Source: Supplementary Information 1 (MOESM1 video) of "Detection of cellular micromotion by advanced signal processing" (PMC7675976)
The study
The authors film unlabelled-light (transmission) and calcium-dye images of cultured HL-1 cardiac cells, which are spontaneously active, and compare signal-processing schemes that try to predict calcium activity from small cell movements in the transmission video.

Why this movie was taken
It shows one field in five grey-scale panels. Top left: brightfield transmission. Top middle: fluorescence of the calcium dye Cal-520, used as reference. Bottom, all computed pixel by pixel from transmission: left, temporal bandpass filter (2 to 15 Hz); middle, bandpass plus matched filter (each pixel's own averaged template); right, bandpass plus a one-dimensional convolutional neural network (1D CNN) trained to predict fluorescence. Bottom panels are processed outputs, not direct images of cells. The data were analysed at 50 frames per second; the movie's playback speed, duration in real time and scale are not stated, and no clock or scale bar is printed.

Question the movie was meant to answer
Does each processed panel change with calcium fluorescence, where in the field, and how do the three schemes compare?

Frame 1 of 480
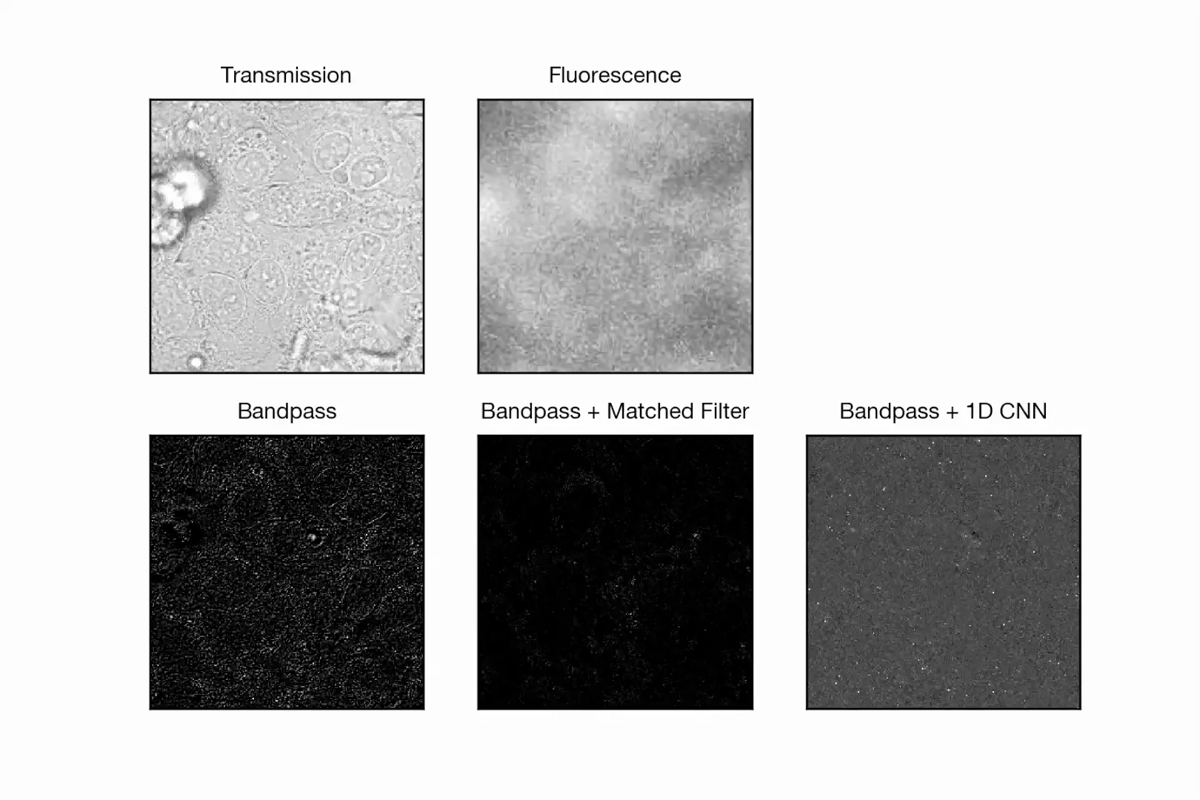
HL-1 cells, a line derived from mouse atrial tumour muscle, form a flat, nearly continuous sheet here, with oval nuclei and nucleoli visible by refraction alone. The bright, rounded bodies at one edge are probably detached or dying cells lying on the sheet. In work on these cells, spontaneous depolarisation opens L-type calcium channels, the entering calcium releases more from the sarcoplasmic reticulum through ryanodine receptors, and gap junctions pass excitation between neighbours. Calcium binding to troponin then lets myofilaments shorten, until SERCA and the sodium-calcium exchanger clear the calcium. Sarcomeres range from clearly banded to disorganised between HL-1 clones, and one clone keeps calcium transients without contracting [PMC3938655], so a beat here may shift the cell's contents only slightly. The experiment asks whether that micromotion alone can report the calcium transient that Cal-520 shows directly.

The cells show no coordinated movement at this moment: the bandpass output is fine speckle with only faint cell texture, the matched filter is almost silent, and the CNN output is an even background with isolated specks. The sheet is therefore probably between contractions. Cal-520 signal is diffuse and uneven, which may reflect dye loading, cell thickness or out-of-focus light as much as calcium, so one frame cannot tell whether calcium is at rest.

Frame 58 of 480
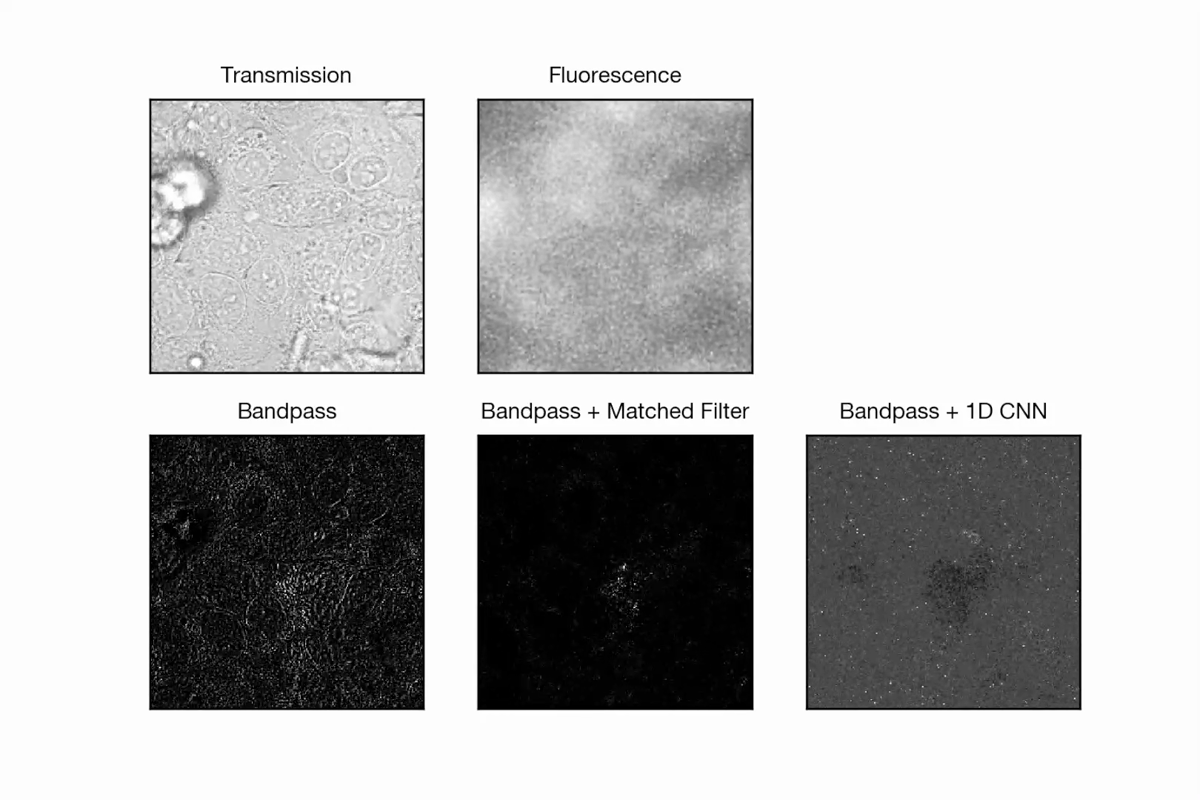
A group of cells in the middle of the sheet is probably starting a beat. The bandpass output, noise-like until late in the interval, now shows dense fine texture there, and the matched filter lights up in the same place, so the change resembles those pixels' own recurring template. Fainter outlines of nuclei and of the rounded bodies also appear, perhaps because contracting cells tug on their neighbours, though stage vibration could do the same.

The CNN output darkened over this group well before the motion signal rose, with a weaker patch to one side and a small bright spot nearby. Darkening probably means lower predicted fluorescence, perhaps the trough before a transient, if the network's time window includes upcoming frames.

Cal-520 shows no clear change. Calcium normally rises before shortening, so either its rise is hidden in diffuse signal, or temporal filtering has spread the motion signal earlier than the movement itself.

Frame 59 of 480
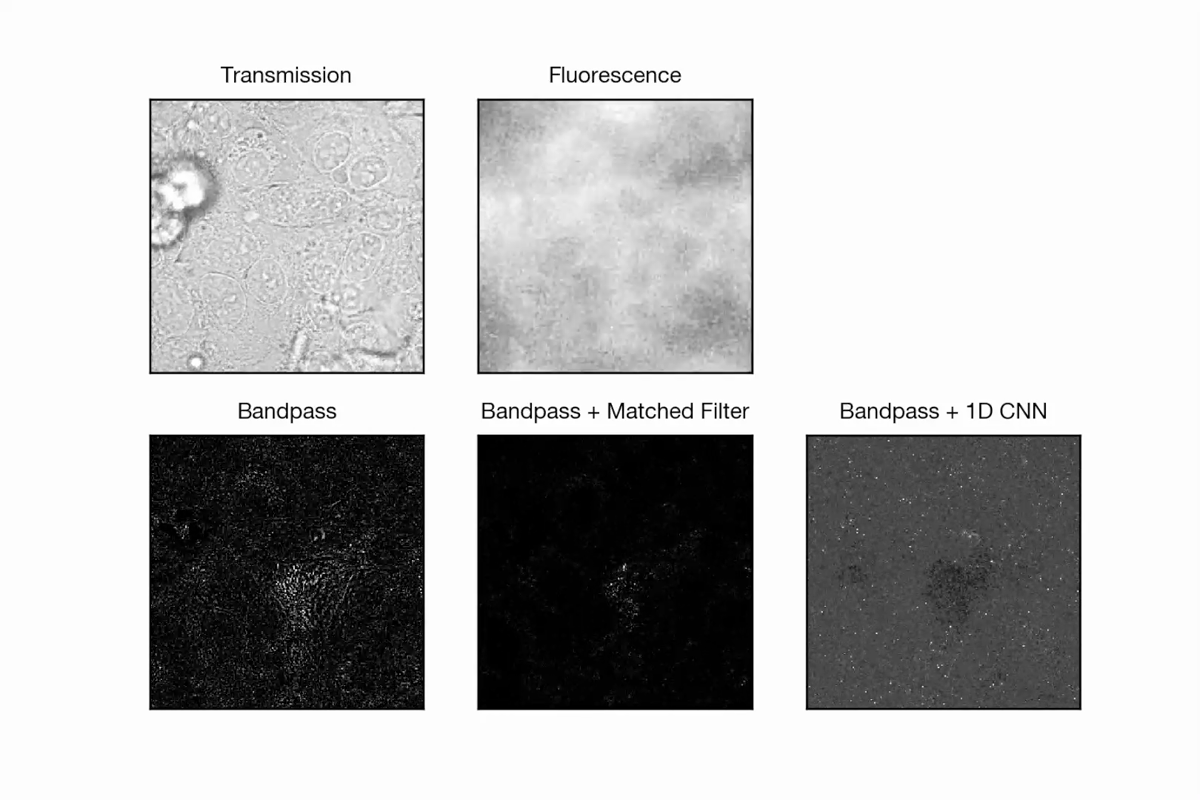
The sheet is now firing a calcium transient: Cal-520 brightens across nearly the whole field within one frame, while the transmission image stays the same. Such near-simultaneous onset fits an action potential passing through gap junctions. Contracting HL-1 clones conduct at about 29 to 41 mm per second [PMC3938655], fast enough to cross a field holding only about a dozen nuclei well within one camera frame, so no wave direction can be read.

The rise is uneven. It is about one and a half times larger in the central group than elsewhere, although that group's resting dye signal is no brighter, so its cells probably release more calcium, with thickness and out-of-focus light as alternatives. Several rounded patches brighten less; some lie over nuclear outlines, which would fit calcium reaching nuclei later than cytosol, while others may be thinner or less loaded cells.

Movement is still confined to the central group, where bandpass texture persists while outlines of nuclei and rounded bodies elsewhere fade; the matched filter stays there too. The matched-filter signal began several frames before this calcium rise, which favours filter smearing over a hidden rise, though a lead of one to three frames means little because the Cal-520 panel refreshes only that often. The CNN patch stays dark, so its output does not yet follow calcium upward.

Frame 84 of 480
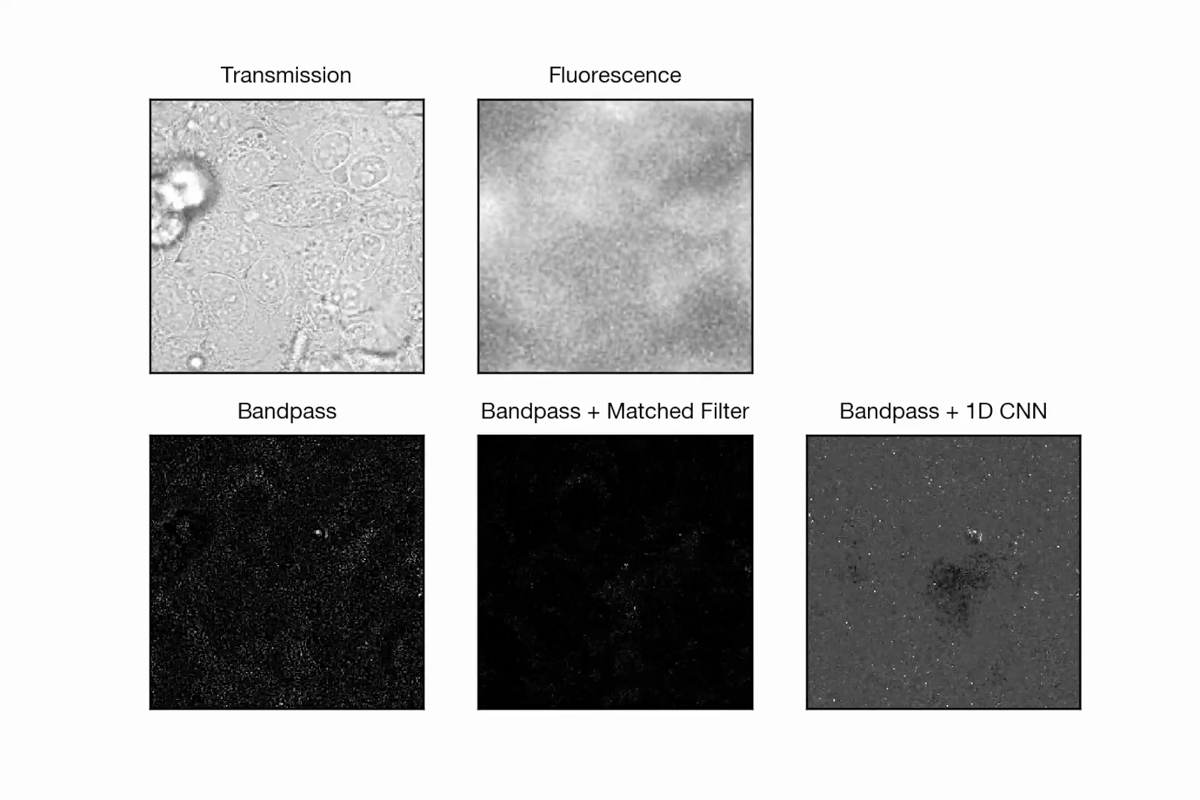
The sheet completes one beat and largely relaxes. The central cells move most strongly about four frames after the calcium rise, after a brief dip in bandpass texture, and the side patch and, weakly, the corner cells move with them. This texture fades within a few more frames, while Cal-520 is still falling. Relaxation may be too slow and smooth to pass the filter strongly.

Calcium falls steeply at first and then more slowly, as expected if SERCA and the sodium-calcium exchanger clear it at a rate that drops with its concentration. The central cells clear it faster than most: ten frames after onset they have lost about 60% of their rise and the whole field about 40%, and roughly a quarter remains across the field at the end of the interval. Larger and briefer calcium rises therefore coincide with the strongest movement.

The CNN output flips from dark to bright in the central group, a side patch and a weaker corner patch, stays bright after most bandpass motion fades, then darkens again. It therefore tracks the transient's duration better than the matched filter, but only in some of the cells whose calcium rose. The renewed darkness suggests a between-beat state rather than a trough before firing.

A small spot beyond the central group keeps showing in bandpass and CNN while Cal-520 only declines, probably a moving granule.

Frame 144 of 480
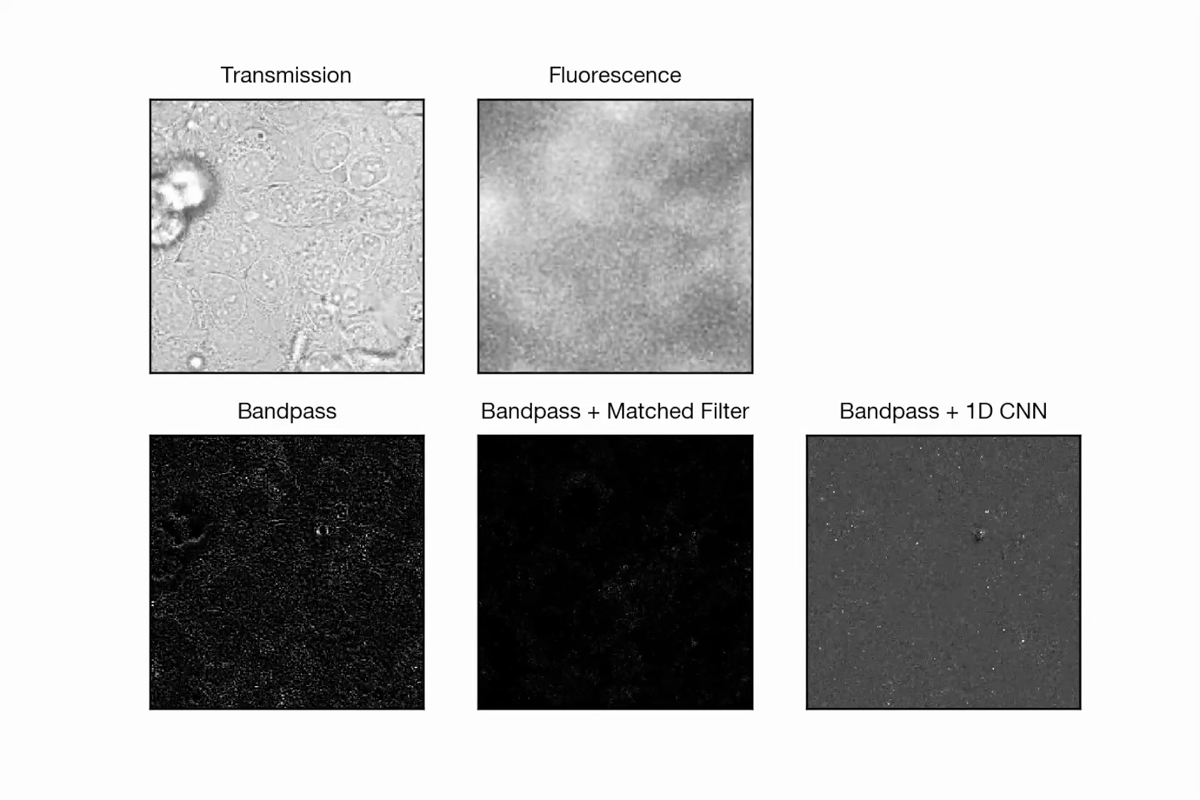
The sheet finishes relaxing and comes to rest between beats: Cal-520 loses the last quarter of its rise during the first part of the interval, then holds its diffuse, uneven pattern with no new rise, and the matched filter stays almost silent. The cells have probably returned calcium to the sarcoplasmic reticulum and across the membrane, and are waiting for the next spontaneous depolarisation.

The CNN's dark patch over the central cells fades early in this quiet period and then disappears, so my reading of darkness as a between-beat state was wrong. Darkness instead flanks the beat on both sides, probably as an undershoot from removing slow signals or from the network's time window, though slow late relaxation could contribute after the beat.

The small spot beyond the central group keeps flickering in bandpass and CNN while calcium is quiet, supporting a granule jostled or carried independently of contraction. The matched filter responds to it briefly near frame 119 and otherwise largely ignores it. Bandpass outlines of nuclei and rounded bodies return late without a calcium rise, which favours vibration over cells tugging on neighbours.

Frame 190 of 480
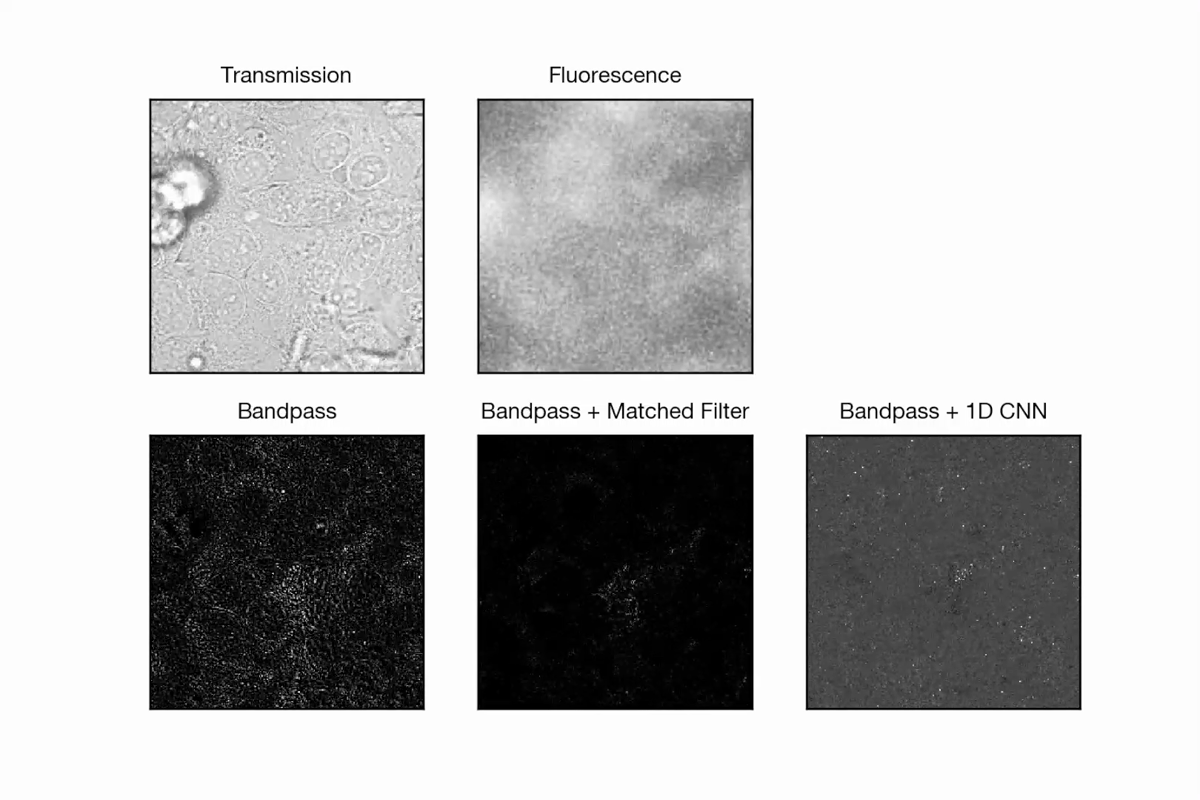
The central cells are probably entering a second beat. After a quiet stretch, bandpass texture rises abruptly in the same group as before, and the matched filter brightens there and along a weaker strip beside it. The return to these cells suggests a lasting local property, perhaps better-organised myofibrils, a larger calcium rise like the one they showed in the first beat, firmer attachment or more granules to reveal motion, rather than a chance disturbance.

Cal-520 shows no rise yet, so the motion signal again leads visible calcium by a few frames. Shortening should follow calcium, so this repeat fits filtering that spreads the signal backward in time. The lead is close to the one to three frames between refreshes of the Cal-520 panel, however, so it is weak evidence on its own.

The CNN's dark patch forms well before the motion, deepens, then weakens and gives way to a few bright specks in part of the group. Calcium fluorescence stays flat meanwhile, so the darkness does not report a real calcium dip, which supports a processing undershoot.

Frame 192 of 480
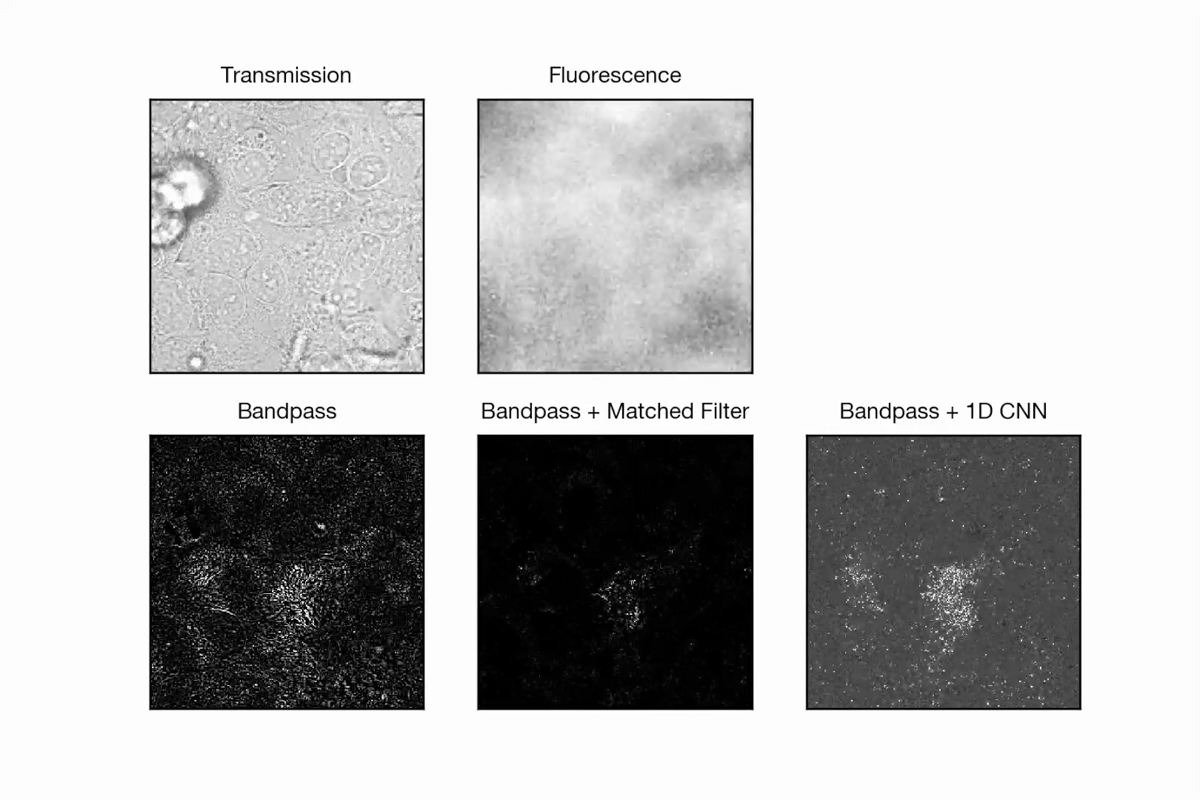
The sheet fires its second calcium transient, and the central cells now probably shorten in earnest. Cal-520 brightens across most of the field in one frame and further in the next, with a few patches staying dimmer, again as expected if gap junctions spread excitation too fast to show a direction. The rise is again largest in the central group.

Bandpass texture in the central group drops as calcium first rises, then returns stronger there and in the side patch. Early texture, a gap and a larger burst would fit a filter that rings around a single shortening, if the panel shows signal magnitude. The first beat had the same gap before its main burst. That further supports the earliest motion being filter smearing. The matched filter bridges the gap, keeping its central signal throughout.

The CNN brightens strongly in the central group and side patch only after calcium starts rising, as in the first beat. Elsewhere calcium rises without CNN brightening, probably because those cells move too little. The side patch brightens although its calcium rise is no larger than average, so a large rise is not required for detectable movement.

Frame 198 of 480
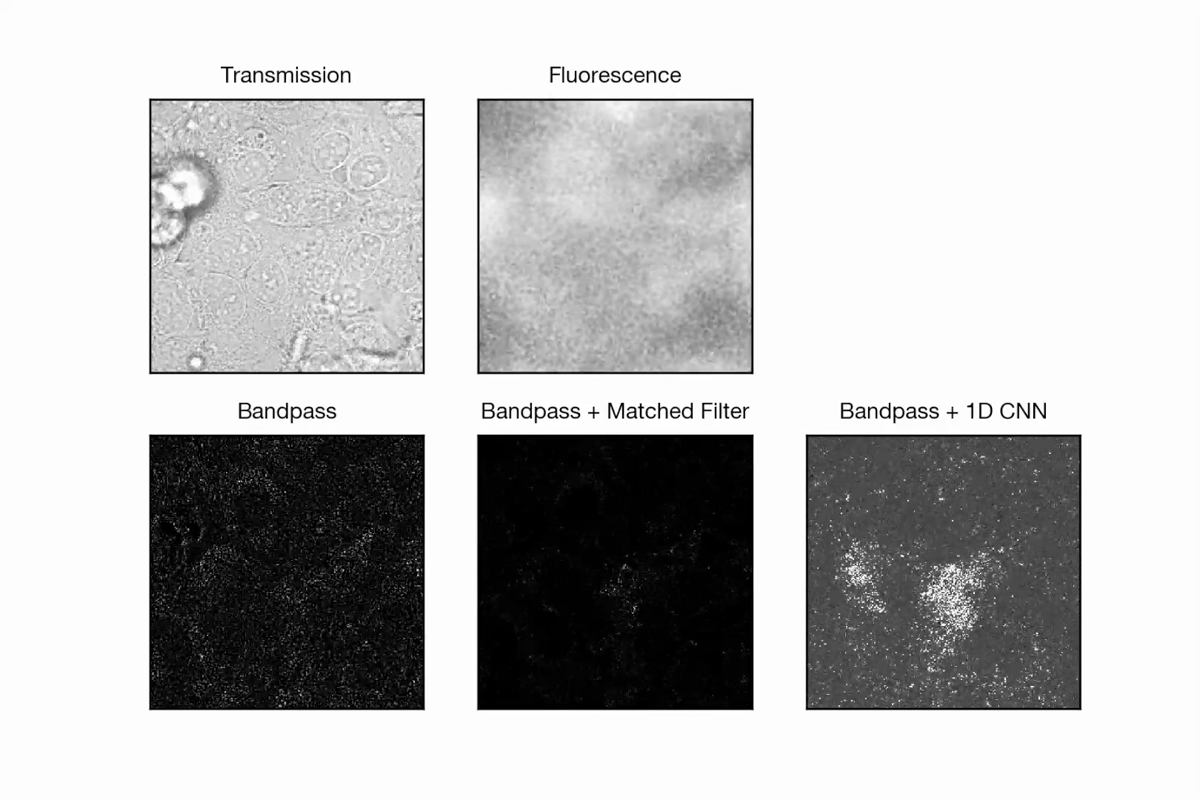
The sheet is already clearing calcium from its second transient, and fast shortening has ended. Bandpass texture in the central group stays strong for one more frame, then collapses within a frame or two to near background. Cal-520 falls steeply from its peak, losing nearly half of its rise across the field and about 60% in the central group by the end of the interval, so there is no plateau. Calcium is still clearly raised, and cells near peak shortening or relaxing slowly would move too little for a filter that reports change rather than position.

Cal-520 also becomes more even: patches that brightened least at onset hold their level while their surroundings dim, so some areas over oval nuclear outlines now look relatively bright. In mouse heart muscle cells nuclear calcium rises and falls later than cytosolic calcium [PMC4405540], so this modestly supports the nuclear explanation. Not every slow area lies over a clear nucleus, however, and out-of-focus light makes the match uncertain.

The CNN output strengthens in the central group and side patch for several frames after motion fades, as in the first beat, then holds. It probably infers the transient from the recent motion pattern. The matched filter dims, leaving only a weak central remnant.

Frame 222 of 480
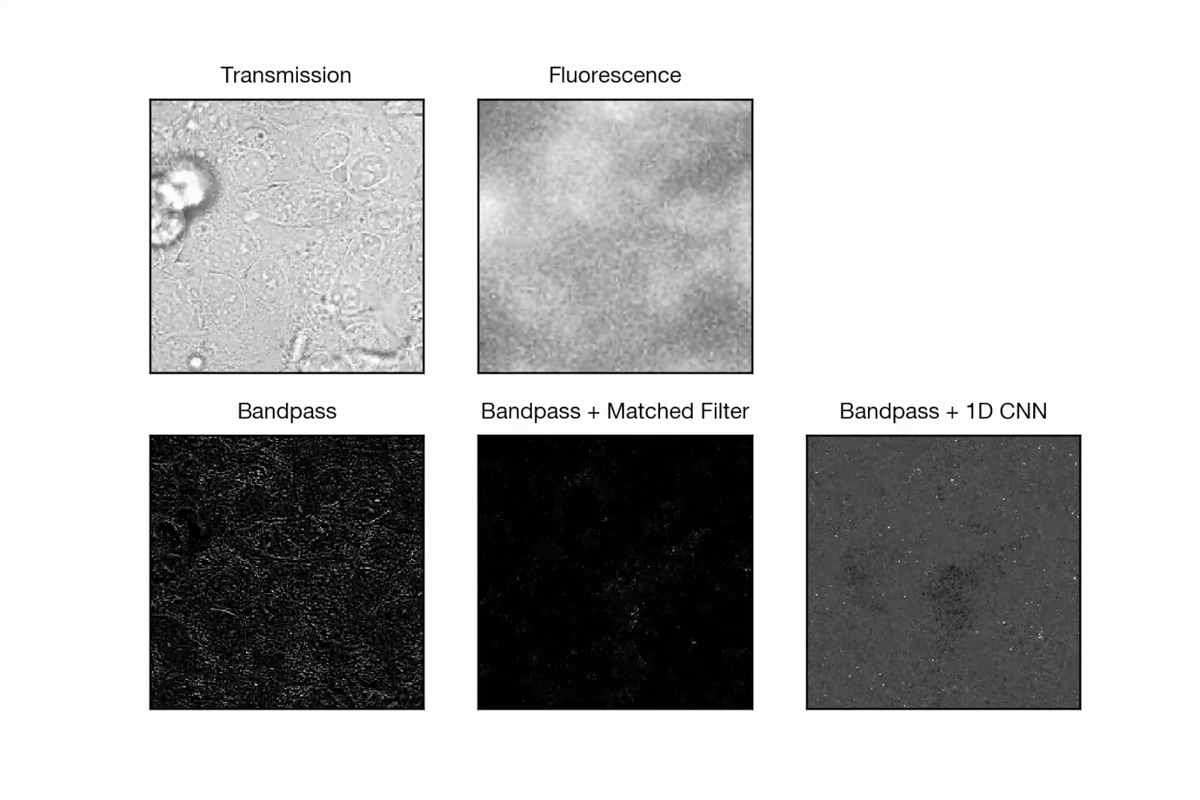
The sheet relaxes from its second beat, clearing calcium gradually: Cal-520 falls smoothly from about half of its rise to about 15%, and the patchy contrast of the resting pattern partly returns. This fall over tens of frames, after a rise of one or two, fits continued uptake by SERCA and extrusion by the sodium-calcium exchanger, although neither is observed directly.

The CNN brightness over the central group and side patch weakens, vanishes and turns dark while about a fifth of the central cells' calcium rise remains. At half height its brightness lasted about ten frames, longer than the five or so of the local calcium rise, but it cuts off sharply and misses the slow tail. The dark phase repeats in the same cells and outlasts the brightness, again fitting an undershoot, perhaps with some slow relaxation.

The cells produce no new burst of local motion, and the matched filter keeps only weak central specks. Late on, bandpass outlines nuclei and cell edges across the whole field without a calcium rise, so vibration is likelier than contraction. Neither the matched filter nor the CNN responds to it across the field.

